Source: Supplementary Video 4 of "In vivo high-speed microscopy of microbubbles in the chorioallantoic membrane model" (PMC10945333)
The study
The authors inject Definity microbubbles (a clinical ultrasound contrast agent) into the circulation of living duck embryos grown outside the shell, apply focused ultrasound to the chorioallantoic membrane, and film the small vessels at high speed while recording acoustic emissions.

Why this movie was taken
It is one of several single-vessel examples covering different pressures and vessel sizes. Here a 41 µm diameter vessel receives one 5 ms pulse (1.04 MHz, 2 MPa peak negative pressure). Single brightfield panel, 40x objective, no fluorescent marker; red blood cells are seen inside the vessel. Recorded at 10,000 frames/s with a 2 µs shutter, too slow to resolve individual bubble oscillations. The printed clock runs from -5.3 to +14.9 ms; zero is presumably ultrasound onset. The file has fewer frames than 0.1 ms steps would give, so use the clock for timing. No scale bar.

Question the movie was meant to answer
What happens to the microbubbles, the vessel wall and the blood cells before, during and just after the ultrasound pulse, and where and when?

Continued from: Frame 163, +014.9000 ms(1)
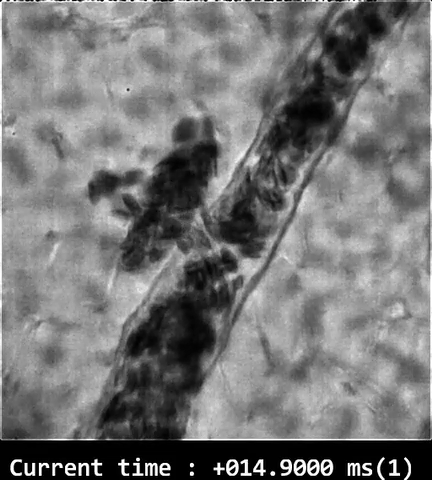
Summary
This chorioallantoic vessel normally confines red cells and plasma within a thin endothelial wall while the embryonic heart drives flow. Before onset (-5.3 to -0.1 ms), blood drifted steadily at about 0.6-0.9 mm/s from the lower to the upper end and both walls were intact. By +0.1 ms, a gas body about 50 µm across, probably expanded or merged microbubbles, lay beyond the left wall, joined to the lumen by a neck, and red cells had scattered. At +0.2 ms a gas body lay farther out, near the edge of the field, and it was gone from view by +0.3 ms, leaving a breach in the left wall. Blood then ran toward the lower end, against the earlier drift, slowing from roughly 0.05 m/s around 0.6 ms. The lower column stopped and reversed between about 2.2 and 3.7 ms, so blood then fed the breach from both sides. By 14.9 ms the lower, originally upstream column rose at about 0.006-0.007 m/s, some eight times resting flow, while the upper column still ran backward at about 0.0025 m/s. Vessel pressure probably sustained the leak after the pulse. The area of escaped cells roughly doubled between 5.7 and 14.9 ms, while the right wall stayed continuous.

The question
The movie answers partly. Its clearest answer concerns the wall and blood: the intact wall at -0.1 ms, gas outside it at +0.1 ms and the interrupted left wall at +0.2 ms place the breach within about the first 0.1-0.2 ms. The tissue blurs at onset and sharpens again between 4.9 and 5.1 ms, which supports zero as the start of the 5 ms pulse. Frames at 0.6 and 2.6 ms show red cells leaving; 5.7-14.9 ms show leakage outlasting the pulse. A lasting breach is not needed for flow reversal, because another vessel in this study reverses without one. Bubble fate is less clear: no bubble was identified beforehand, and the gas probably left the field at about 0.7 m/s, though collapse or a move in depth is possible. Radiation force can push microbubbles out of brain microvessels in other work (PMC11798480). At 0.1 ms steps, the movie cannot show oscillations, jets or how the wall tore, and small gas could hide among red cells.

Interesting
1. The lower segment ends about 15-20% wider than at rest and is still widening at 14.9 ms while it supplies the leak, whereas the upper segment well above the breach keeps its width. A recoiling wall would narrow, so inflow from the supply side, arriving faster than the hole passes cells, fits better. High confidence in the widening, low in the cause; depth shifts may contribute. Track diameter and cell speed along a longer segment; compare vessels with flow stopped.

2. Cells pass in ones and twos, roughly alternating between sides, though the lips look 35-40 µm apart. The usable hole may be narrower, perhaps partly covered by a wall flap. Moderate confidence in the sequence, low in the flap. Label endothelium and image the tear in three dimensions.

3. Escaped cells keep separate rounded or oval outlines, arguing against wholesale lysis; avian red cells may tolerate this squeezing. Moderate confidence, but subtle membrane damage would be invisible. Add a membrane-impermeant dye, measure free haemoglobin, and repeat with mammalian blood.

